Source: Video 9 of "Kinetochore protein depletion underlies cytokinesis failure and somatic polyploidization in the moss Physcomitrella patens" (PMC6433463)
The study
The authors tag conserved kinetochore proteins in living moss protonemal cells to see where they are, and deplete them with inducible RNAi to test what they do in cell division. Most of the moss's tissues are haploid.

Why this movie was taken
It is part of the long time-lapse work following individual cells after depletion of SKA1, an outermost kinetochore component. The line carries an RNAi construct against the SKA1 5'UTR, switched on by 5 µM β-estradiol added 5–6 days before imaging. The parental line expresses GFP-tubulin (green, labelled MT, microtubules) and histone H2B-mRFP (magenta, labelled nucleus, marking chromatin). There is one panel, showing part of a filament cell. Spinning-disk confocal, single focal plane, one image every 5 min; the printed clock (hr:min) runs from 00:00 to 11:40. Scale bar 10 µm. Many file frames are repeats: about 141 are distinct. No control cell is shown.

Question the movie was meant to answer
What do the nuclear material and microtubules of a SKA1-depleted cell do over many hours, and what becomes of the cell?

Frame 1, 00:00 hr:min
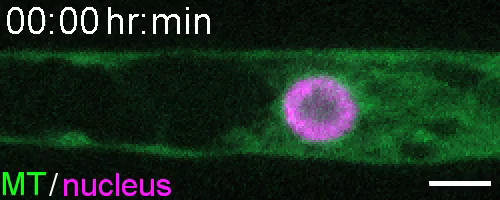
This is a protonemal filament cell of the moss, holding one intact nucleus that is in interphase or just short of mitosis. H2B-mRFP fills a smooth, round nucleus about 11–12 µm across, with no visible chromosome condensation and a chromatin-poor centre that is probably the nucleolus. GFP-tubulin has built no spindle: it lies along the cell cortex, around the nucleus and as a loose meshwork through the dense cytoplasm on one side, where the dark gaps may be small vacuoles or plastids. A large vacuole apparently fills the other side, pressing the cytoplasm into a thin layer against the wall. In moss protonemata, large vacuoles usually lie basally and chloroplasts are denser toward the tip (PMC3476433), so the dense side probably faces the filament tip.

Normally such a cell builds a spindle without centrosomes, its kinetochores attach each chromosome to microtubules, and after anaphase a phragmoplast lays down the cell plate between two daughter nuclei. In other eukaryotes the SKA complex helps kinetochores hold on to growing and shrinking microtubule ends. Depleting SKA1 therefore tests whether chromosomes can align and separate, and whether division can finish.

RNAi has been on for 5–6 days, but this single plane cannot show how much SKA1 remains. The nucleus is not visibly fragmented or multiple, though earlier errors or a changed chromosome number cannot be excluded.

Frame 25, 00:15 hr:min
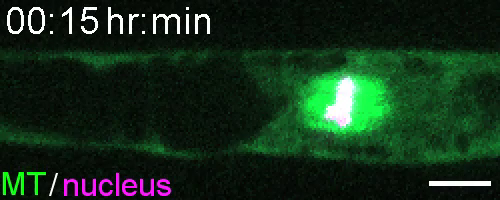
The cell has entered mitosis and built a bipolar spindle within 15 minutes. By 00:05 the H2B-mRFP chromatin has condensed into a ball about 5 µm across and microtubules crowd around it, so the nuclear envelope has almost certainly broken down. A nucleus that condenses this fast was probably already in late G2 or early prophase at 00:00.

Without centrosomes, microtubules probably nucleate around the chromatin and are sorted into two arrays. They are denser on the presumed tip side at first, then form a broad spindle about 14 µm long by 00:15. The chromosomes spread into an irregular mass at 00:10 and then into a narrow plate across the spindle, with one clump still protruding toward the vacuole side.

Spindle assembly and much of chromosome alignment therefore proceed despite the RNAi, perhaps using residual SKA1 or other kinetochore attachments. The clump could reflect weak attachment, but late-congressing chromosomes also occur in normal prometaphase, so it is not yet a defect.

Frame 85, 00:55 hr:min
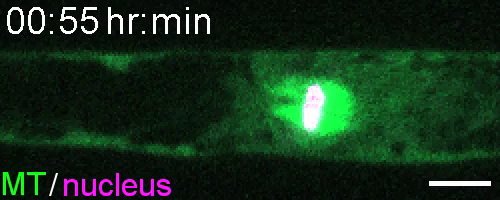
The cell is held in a metaphase-like state: 40 minutes on, the H2B-mRFP chromatin is still one condensed plate across a bipolar spindle, with no separation of sister chromatids. In unperturbed moss protonemata, anaphase usually begins within roughly 10–20 minutes of nuclear envelope breakdown, so this is a clear delay, though no control is shown here.

The clump noted at 00:15 joins the plate by 00:20, so it was probably a late-congressing chromosome. Alignment remains restless: small bulges come and go, the plate tilts and straightens, and its edges reach tubulin-poor margins at 00:35–00:40. Unstable end-on attachments with little SKA1 could keep the spindle checkpoint active and block chromatid separation; the checkpoint itself is not visible.

The spindle stays about 12–14 µm long but keeps reshaping while drifting roughly 5 µm toward the vacuole. By 00:55 its vacuole-side half has frayed into separate bundles while the tip-side half stays dense, perhaps through uneven microtubule loss or tilt out of the plane.

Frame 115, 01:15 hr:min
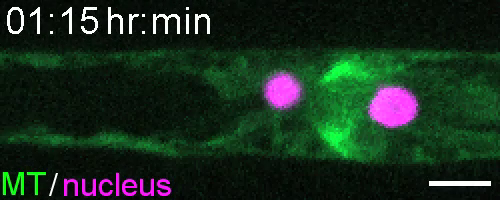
The delay ends: the cell enters anaphase between 00:55 and 01:00, about 50–55 minutes after nuclear envelope breakdown. The sister chromatids therefore could separate, and if the checkpoint was holding the cell, it has been satisfied or overridden.

By 01:00 two H2B-mRFP masses lie about 4 µm apart, and by 01:05 about 14 µm. Segregation is imperfect: the tip-side mass is ragged, with a projection toward the midzone at 01:05. At 01:10 a stray H2B-positive spot about 1.3 µm wide sits among the midzone microtubules, and a second, fainter one lies between them and the tip-side mass. These are probably lagging chromosomes or fragments, consistent with faulty attachment. By 01:15 no separate spot remains, but the tip-side nucleus carries a small bump on its midzone-facing edge, so at least one spot has probably reached it; loss of focus could hide another.

Microtubules between the masses form a dense phragmoplast by 01:10. By 01:15 they have largely cleared from its centre and remain near both side walls, as expected when a cell plate grows outward, though the plate is unlabelled. Both nuclei round up and swell; the tip-side one looks larger, perhaps from unequal chromosome shares or focal position.

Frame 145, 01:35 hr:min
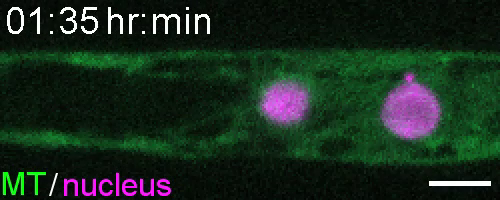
The daughter nuclei re-enter an interphase-like state, but the phragmoplast vanishes so early that the wall between them may never have been completed. At 01:15 dense microtubules stood near both side walls; by 01:20, about 20–25 minutes after anaphase onset, they have gone, leaving a diffuse GFP-tubulin network. In the study's control cell, microtubules that reach the walls at a similar stage stay clustered at both ends of the plate until at least 34 minutes after anaphase onset. The abrupt loss here favours a plate that stopped or failed. No tubulin-free line marks a partition, but the plate is unlabelled, so continuous cytoplasm is not proven. In other cells of the study, chromosomes that linger in the midzone for 6 minutes or more go with failed cytokinesis; here 5-minute sampling cannot time the stray chromatin that closely.

The nuclei swell from about 6 to 8 µm (vacuole side) and 7.5 to 9.5 µm (tip side) while H2B-mRFP dims, consistent with nuclear import and chromatin decondensation. They drift apart to about 20 µm, and by 01:35 the tip-side nucleus has begun to turn back.

A faint H2B-positive body appears on that nucleus's midzone-facing edge at 01:30 and one about 1.5 µm wide touches its flank at 01:35. It is probably a micronucleus or nuclear bud, perhaps from the earlier stray chromatin, though continuity was not complete.

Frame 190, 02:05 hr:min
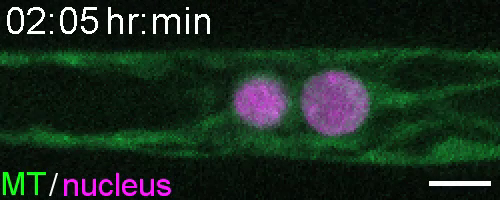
The cell now looks binucleate: the daughter nuclei come together, apparently with no complete wall between them. Their centres close from about 20 to 14 µm within 10 minutes, then more slowly to 12 µm, leaving a gap of roughly 2 µm. The tip-side nucleus does most of the travelling, about 12 µm toward the vacuole; its smaller partner first edges tipward, then turns back with it. By 02:05 the larger nucleus is centred on the place where the phragmoplast stood at 01:10–01:15, which a completed wall should have occupied. This favours cell-plate failure, although the plate is unlabelled.

Microtubule motors probably move the nuclei. By 02:05 GFP-tubulin bundles trail tipward from the larger nucleus between tubulin-poor areas, probably expanding vacuole, which might also push the nuclei or simply fill space they vacated.

Both nuclei keep growing, to about 8.5 and 11 µm, so the size difference persists and is consistent with unequal chromosome shares. The small H2B body fades by 01:45; it may have merged with the nucleus or left focus.

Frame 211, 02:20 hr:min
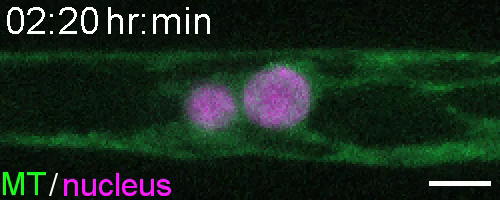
The two nuclei now travel as a pair through what appears to be shared cytoplasm, which strengthens the case for a failed cell plate. Both move toward the vacuole side, the larger by about 9 µm and the smaller by about 8 µm, fastest in the first 5 minutes. Their centres close only from 12 to about 11 µm, and the spacing barely changes after 02:10. The larger nucleus has now passed completely beyond the midpoint of 01:35, which an intact wall should have prevented, although cell drift could account for part of the shift.

In moss protonemata, kinesins carry nuclei along microtubules after division, so both nuclei are probably being moved toward one common position. The larger one is briefly angular on its leading side at 02:10–02:15, then rounds again, as if pulled or pressed against its neighbour. A tubulin-poor space, probably vacuole, enlarges behind it. Nuclear growth has paused at roughly 8 and 10.5 µm, and there is no sign of nuclear fusion.

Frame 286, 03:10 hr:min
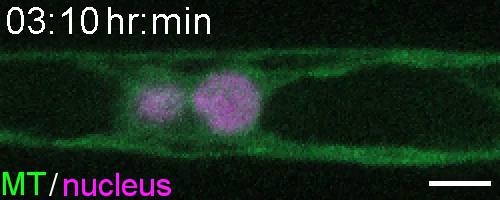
The binucleate cell is settling both nuclei into a shared pocket of cytoplasm, and their migration is slowing down. Each moves another 8 µm or so toward the original vacuole side, but over 50 minutes rather than 15, and the larger nucleus hardly advances after 03:00. Their centres stay about 11 µm apart, so they behave as a linked pair, probably held in one perinuclear microtubule network, without fusing.

On the presumed tip side, the tubulin-poor space grows into one long compartment and the strands crossing it disappear. The vacuole is probably expanding there, confining GFP-tubulin to thick cortical bundles and strands anchored around the larger nucleus. The pair now lies in a cytoplasmic bridge between two vacuolar spaces, with no partition visible.

The smaller nucleus dims and blurs, most likely because it is leaving the focal plane, so this is not evidence of chromatin loss. The larger stays near 10.5 µm, but by 03:10 its side facing its neighbour is pointed and indented, perhaps from local pulling or pressing.

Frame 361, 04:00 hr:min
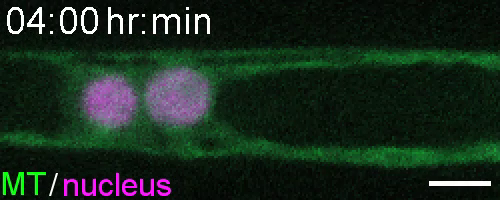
The binucleate cell is still carrying its nuclei as a linked pair, and their migration picks up again. After a pause until 03:15, both nuclei move fastest by 03:25 and then creep on at roughly 1–2 µm per 10 minutes. Each covers about 8 µm toward the original vacuole side. The cell outline shows no matching shift, so this is probably movement through the cell rather than drift of the field.

Their centres stay about 11 µm apart, with a narrow gap and no fusion. GFP-tubulin surrounds both and strands run from the larger nucleus to the cortex, so a shared microtubule network with motors could be moving them. The tip-side vacuole fills the space behind, either following or pushing.

The smaller nucleus sharpens and again measures about 8.5 µm, supporting the view that its dimming was loss of focus. The larger rounds up by 03:15, so its indentation was transient. Neither nucleus condenses its chromatin; both remain interphase-like.

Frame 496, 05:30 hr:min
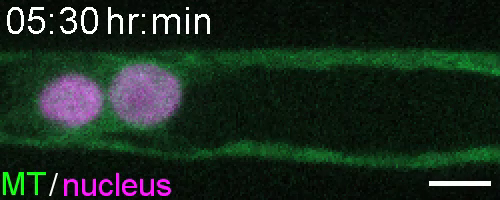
The binucleate cell remains in interphase and keeps carrying its nuclei as a linked pair toward the original vacuole side, but more slowly: about 5–6 µm in 90 minutes, against 8 µm in the previous hour. The advance is uneven. After a slight retreat of about 1 µm between 05:00 and 05:15, the pair moves 2–3 µm by 05:30, when the smaller nucleus is stretched along the cell and tapered at its front. Microtubule-based pulling at its leading side could produce that shape, as could squeezing.

GFP-tubulin-rich cytoplasm moves with the pair into what was vacuole ahead, while the tip-side vacuole fills the space behind and the strands crossing it draw in toward the cortex.

Nuclear growth has resumed slightly, with widths reaching about 10 and 11.5 µm, although stretching contributes at 05:30. DNA replication could accompany this, but nothing here measures it. The nuclei stay separate, with no chromatin condensation or new spindle.

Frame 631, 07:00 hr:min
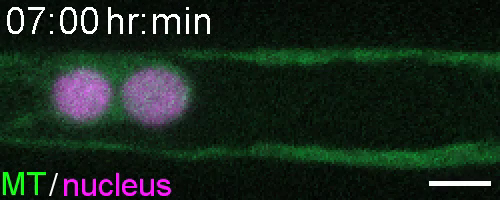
The binucleate cell has stopped carrying its nuclei steadily forward: the linked pair stalls, backs up, and now seems to hover around a position. It advances only about 1 µm more by 06:00, retreats roughly 3 µm tipward by 06:45, then edges forward again by about 0.5 µm, for a net retreat of 1.5–2 µm. Both nuclei reverse together, with centres still about 12 µm apart. This fits opposing microtubule forces near balance within one shared network, though vacuolar pressure or cytoplasmic movement could also shift the pair.

The smaller nucleus loses its taper and is round by 07:00, as expected if net pulling or squeezing eased. The gap between the nuclei widens slightly, holding GFP-tubulin-containing cytoplasm. Neither nucleus fuses or condenses its chromatin, so the cell stays in interphase.

Both nuclei end slightly narrower (about 9.5 and 11 µm), so the growth noted at 05:30 was probably mostly stretching or a change in focus, and gives no support for DNA replication.

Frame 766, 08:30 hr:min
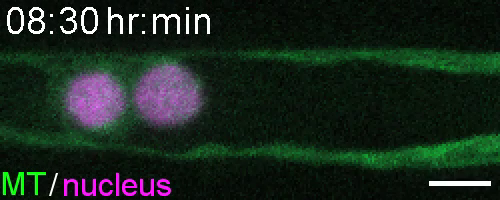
The binucleate cell shuttles its nuclei back and forth as a linked pair rather than holding them in place. The advance toward the original vacuole side that had just resumed carries both about 2–2.5 µm further by 07:15, then nearly stalls. From about 08:00 the pair reverses and accelerates, retreating about 5 µm tipward by 08:30, beyond where it was at 07:00.

The centres stay nearly 12 µm apart throughout, which fits a shared microtubule network. As the pair retreats, GFP-tubulin-containing cytoplasm goes with it and a tubulin-poor space opens ahead of the smaller nucleus, probably vacuole. That vacuole could be pushing the nuclei or simply filling space they leave; shifting motor pull is equally possible. The larger retreat weakens the earlier idea of hovering near force balance.

Both nuclei stay round, separate and essentially unchanged in size, with no condensation or spindle, so more than seven hours after its failed division the cell remains in interphase.

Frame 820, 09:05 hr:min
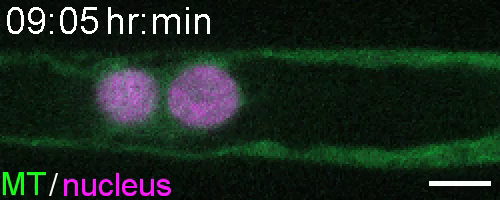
The binucleate cell goes on carrying its paired nuclei tipward, so the reversal that began around 08:00 is now a sustained run. After a near-pause until 08:40, both nuclei move at about 0.2 µm/min. By 09:05 they have covered 5–6 µm, or roughly 10 µm since 08:00, probably undoing all the net advance made after 04:00.

The larger nucleus leads: it edges forward during the pause while the smaller stays put, so the gap between them widens slightly before partly closing. Pulling on the leading nucleus through a flexible microtubule link would fit that order better than vacuolar pressure from behind, although the difference is under 1 µm. By 09:05, a small GFP-tubulin-positive point projects from its leading edge, perhaps a strand anchoring it. Motors cannot be identified here.

The larger nucleus appears slightly wider (about 11.6 µm) and shows a faint chromatin-poor centre, probably its nucleolus, so a focus change may explain the apparent growth. Chromatin stays uncondensed, the nuclei remain separate, and no spindle forms.

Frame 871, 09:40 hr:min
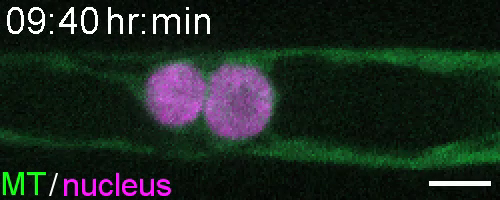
The binucleate cell keeps carrying its nuclei tipward while both nuclei swell, and the trailing smaller one catches up. The larger advances about 6 µm, steadily until about 09:25 and then more slowly. The smaller covers nearly 8 µm: quick at first, almost pausing from 09:15 to 09:25, then fastest by 09:40. Their centres therefore close from about 12 to 10 µm, mostly after 09:25, and the nuclei appear to touch.

The previous note favoured pulling on the leading nucleus, but the GFP-tubulin point at its front is gone by 09:15 while it moves on at the same speed, so that strand is probably not the main tow line. Motors may act on each nucleus separately, or the network between them may be shortening. Behind the smaller, GFP-tubulin-containing cytoplasm tapers to the cortex.

The larger nucleus grows from about 11 to 12 µm and the smaller from about 9.5 to 10 µm, while a chromatin-poor centre, probably the nucleolus, sharpens in the larger. Growth of both at once is hard to explain by focus alone and would fit late G2, although DNA replication is not measured. Both are also slightly wider across the cell than along it, as mutual pressing would produce. A nuclear boundary remains and chromatin is not visibly condensed, so contact has not led to fusion.

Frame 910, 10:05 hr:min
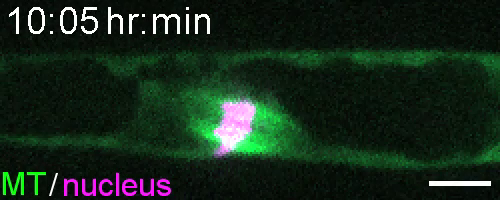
The binucleate cell enters mitosis again and gathers chromatin from both nuclei into one spindle. At 09:45 the nuclei are still intact, pressed together along a flattened face and slightly larger again. By 09:50 both have lost their round outlines and are condensing into a joined mass; the smaller still has a looser ring, so it may lag slightly. Near-synchronous entry fits exposure to the same mitotic kinases in shared cytoplasm, further supporting failure of the earlier cell plate.

By 09:55 GFP-tubulin crowds around a compact chromatin ball, and by 10:00 a bipolar spindle forms, about 17 µm long at 10:05 and denser tipward. The combined chromosomes form a thick, tilted plate with a clump protruding toward a side wall. A faint H2B-positive body on the tip side at 09:55 then disappears, probably by congressing or leaving focus.

Mitotic entry after the nuclei had swollen suggests that DNA was replicated, although nothing here measures it. If so, the spindle probably carries about twice the original chromosome complement, making alignment with little SKA1 harder; incomplete alignment is not yet a defect.

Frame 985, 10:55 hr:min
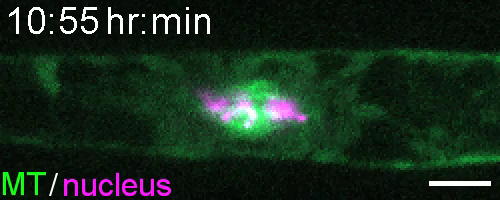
The cell's second mitosis is delayed and then enters a visibly faulty anaphase, leaving chromosomes behind in the middle. The pooled chromosomes stay in one restless plate until 10:50: a clump protrudes toward the original vacuole side at 10:20, the plate is tilted and ragged at 10:30, stands straight and compact at 10:45, and is tilted but still unseparated at 10:50. Meanwhile the spindle shortens from about 17 to 13 µm and moves off the side wall toward the cell's centre. From 10:35 GFP-tubulin-containing strands and patches break into the tip-side vacuole, which had stood open since about 03:00, so the cell begins to redistribute its cytoplasm while still in metaphase.

Sister chromatids separate between 10:50 and 10:55, roughly an hour after nuclear envelope breakdown, a delay much like the first. By 10:55 two H2B-mRFP masses lie about 11 µm apart, but a hooked body remains among the midzone microtubules, apparently joined to the vacuole-side mass. These are probably lagging chromosomes or a chromatin bridge, with far more chromatin than the small stray spots of the first division. Chromosomes attached to both poles, made likelier by low SKA1 and a doubled complement, could explain this. Near-complete alignment therefore did not ensure correct attachment.

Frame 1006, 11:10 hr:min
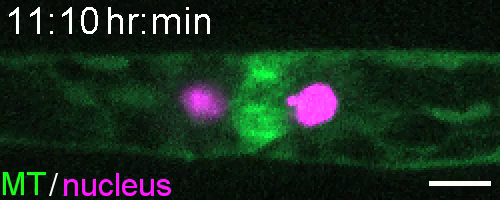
The cell completes the bulk of its second chromosome segregation and begins another cytokinesis, with stray chromatin apparently swept toward one daughter. By 11:00 the hooked material has become a compact H2B-positive body among the midzone microtubules. By 11:05 two small bodies sit at the tip-side edge of the phragmoplast, and by 11:10 they are replaced by a bud about 1.5 µm wide on the tip-side nucleus. One or both have probably reached that nucleus, whether merging or only touching, although loss of focus could also hide them. The link to the vacuole-side mass suggested earlier therefore broke or was only overlap. Stray chromatin thus stays in or beside the midzone for about 10 minutes; in other cells of this study, lagging chromosomes present for 6 minutes or more go with failed cytokinesis.

The daughters move to about 18 µm apart and round up to roughly 7 µm, more alike in size than after the first division. The vacuole-side nucleus dims at 11:10, probably by leaving focus.

GFP-tubulin spreads from a compact midzone to nearly the full cell width by 11:10, thinning unevenly behind its dense edges, as an expanding phragmoplast would. The first division also reached this stage and apparently failed, so completion is not assured.

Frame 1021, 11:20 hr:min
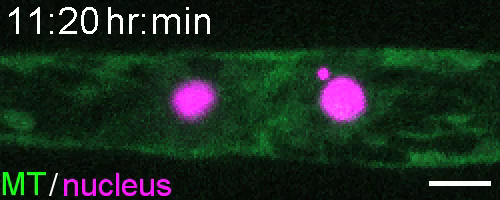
The cell exits its second mitosis with a micronucleus beside the tip-side daughter nucleus. The H2B-mRFP bud is separated from it by a narrow gap by 11:15 and is a smooth, round body about 2 µm wide at 11:20. It probably holds one or more lagging chromosomes that formed their own envelope, though a thin link out of focus is possible. It travels tipward with its neighbour, shifting toward the side wall.

The main nuclei round up at about 7 µm and their centres separate from 18 to 24 µm, mostly through tipward movement of that daughter after 11:15. The vacuole-side nucleus brightens again by 11:15, supporting loss of focus.

The phragmoplast disassembles within 5 minutes, leaving oblique GFP-tubulin strands that are only slightly stronger near the walls and fade into a diffuse network by 11:20. Control cells in the study instead keep bright microtubule clusters at both ends of the plate for more than 10 minutes. The early loss, like that in the first division, favours failure, although an unlabelled plate could still have formed.

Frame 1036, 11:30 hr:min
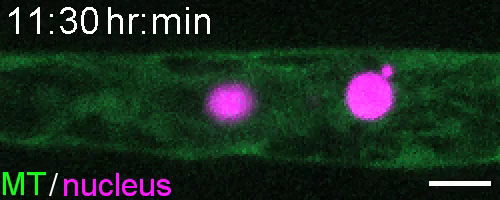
The cell begins to move its vacuole-side nucleus tipward, so the daughters stop separating and start to close in. The tip-side nucleus advances about 3 µm, then 1.5 µm; its partner barely moves until 11:25, then covers about 5 µm by 11:30. Their centres go from 24 to 26 and back to about 23 µm. Microtubule motors probably drive this, and it recalls the approach after the first failed division. However, the follower has not clearly passed the former midzone, so a new cell plate is not ruled out. GFP-tubulin-containing cytoplasm has now spread through most of both former vacuolar spaces, as a diffuse network with patches that may be plastids and no visible partition.

The micronucleus overtakes its neighbour, passing from its trailing to its leading side. At 11:25 the nucleus is drawn to a point against it, then rounds up to nearly 8 µm with the body still touching. A tether within a rotating nucleus, or separate transport with brief contact, could explain this; full separation is therefore less certain than at 11:20.

A very faint H2B-positive spot between the nuclei, seen from 11:25, may be a second stray fragment out of focus.

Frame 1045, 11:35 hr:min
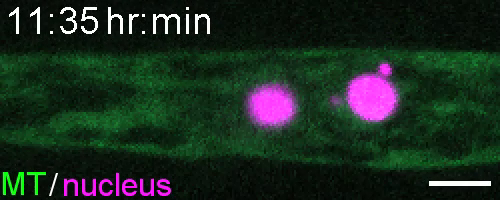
The cell accelerates its vacuole-side nucleus tipward and brings the daughters together again, now favouring a second failed cytokinesis. The follower covers about 6–7 µm in 5 minutes while the tip-side nucleus barely moves, closing their centres from about 23 to 16 µm. Adding its earlier advance, the follower has roughly reached or passed where the 11:10 phragmoplast stood, which a completed wall should have prevented. The plate remains unlabelled, and that position is only approximate. The cell outline shows no matching shift, so this is probably motor-driven transport through a faint GFP-tubulin network.

The faint H2B-positive spot is now clearer, just behind the tip-side nucleus and about 3–4 µm farther tipward. If it is the same body, it is probably a second micronucleus, partly out of focus, carried the same way. The first still touches its neighbour's surface. Faulty segregation has thus probably left chromatin in at least two small bodies, while the main nuclei, about 8 µm wide, remain interphase-like.

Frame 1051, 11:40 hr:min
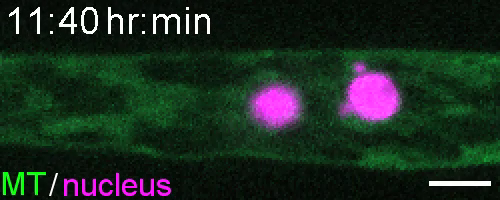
The cell nearly halts the approach of its daughter nuclei: the vacuole-side nucleus advances less than 1 µm and its neighbour hardly moves, leaving their centres about 16 µm apart. Motor pull may have eased or met resistance in the cytoplasm.

The small H2B-positive bodies shift around the tip-side nucleus in the same sense. The first moves about 4 µm back to its trailing side and dims, probably by tilting out of focus; the second comes in about 2 µm and now touches the nucleus. A rotating nucleus carrying tethered bodies would explain the shared direction, but their unequal travel suggests loose links or separate transport. Neither has visibly merged.

The movie thus ends with two interphase-like nuclei, two probable micronuclei and no visible partition. This favours a second failed cytokinesis, unproven with the plate unlabelled. In this cell, delayed anaphase, stray chromatin and probable cytokinesis failure recur across both divisions, consistent with SKA1 loss, though no control is shown.

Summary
A moss protonemal cell normally builds a spindle without centrosomes, aligns and separates its chromosomes, then expands a phragmoplast that lays down a cell plate. This cell enters mitosis at about 00:05 and holds its chromosomes in a restless plate. It begins anaphase only between 00:55 and 01:00, leaving small stray H2B-positive spots. A phragmoplast reaches the side walls by 01:15 but is gone by 01:20. The daughter nuclei then come together and pass the place where it stood, so the plate probably failed. For nearly eight hours the cell carries them as an unfused pair, first toward the original vacuole side, then tipward from about 08:00; both swell after about 09:00.

At 09:50 both nuclei condense together, and their chromosomes pool in one bipolar spindle. Anaphase comes about an hour later, between 10:50 and 10:55, with chromatin left among the midzone microtubules. From 10:35 cytoplasm refills the vacuolar spaces. A second phragmoplast forms and disappears by 11:20. The cell ends at 11:40 with two interphase-like nuclei and two probable micronuclei.

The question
The movie answers partly. It shows clearly what chromatin and microtubules did in this cell: two prolonged metaphases (to 00:55 and 10:50), stray chromatin (01:05–01:10, 10:55–11:05), an interphase with paired nuclei (02:05–09:45), one shared spindle (10:00–10:50) and probable micronuclei (11:20–11:40). The cell survives and cycles again, but probably becomes binucleate and then doubles its chromosome complement in one spindle.

Cytokinesis failure is strongly supported the first time, by nuclei crossing the division plane (02:05–02:20) and later sharing a spindle. The second failure is only favoured (11:15–11:40). The study's control cells offer a comparison: one takes about 16 minutes from envelope breakdown to anaphase, and another keeps microtubules at both ends of the plate until at least 34 minutes after anaphase onset. Without a plate marker or an SKA1 measurement in this cell, the movie alone cannot attribute these events to SKA1 loss.

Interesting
1. Both phragmoplasts spread nearly across the cell, then vanished within 5–10 minutes. In other cells of the study, lagging chromosomes persisting 6 minutes or more go with failed cytokinesis, and an SKA1-depleted cell with persistent laggards shows no FM4-64-stained plate. Here the first failure followed only small stray spots, yet microtubules had reached the walls. The plate may form and then fail to fuse or mature. The first failure is fairly certain; the cause is a guess. FM4-64 imaging of cells with small stray chromatin, at short intervals and with RNAi-resistant SKA1 added, would test this.

2. The paired nuclei travel far from the division site, then return tipward from about 08:00 and swell, shortly before mitosis at 09:50. The cell may reposition nuclei in late G2. The movement and swelling are clear, but their link to the cell cycle is speculative. A replication marker such as PCNA in many binucleate cells, with kinesin mutants or brief microtubule depolymerization, could test it.

3. The small H2B-positive bodies shift around the tip-side nucleus from 11:25 to 11:40. They could be tethered to a rotating nucleus or transported separately. Confidence is low in one focal plane. Fast z-stacks with nuclear-envelope and centromere markers would show tethers, rotation and whether the bodies carry whole chromosomes.

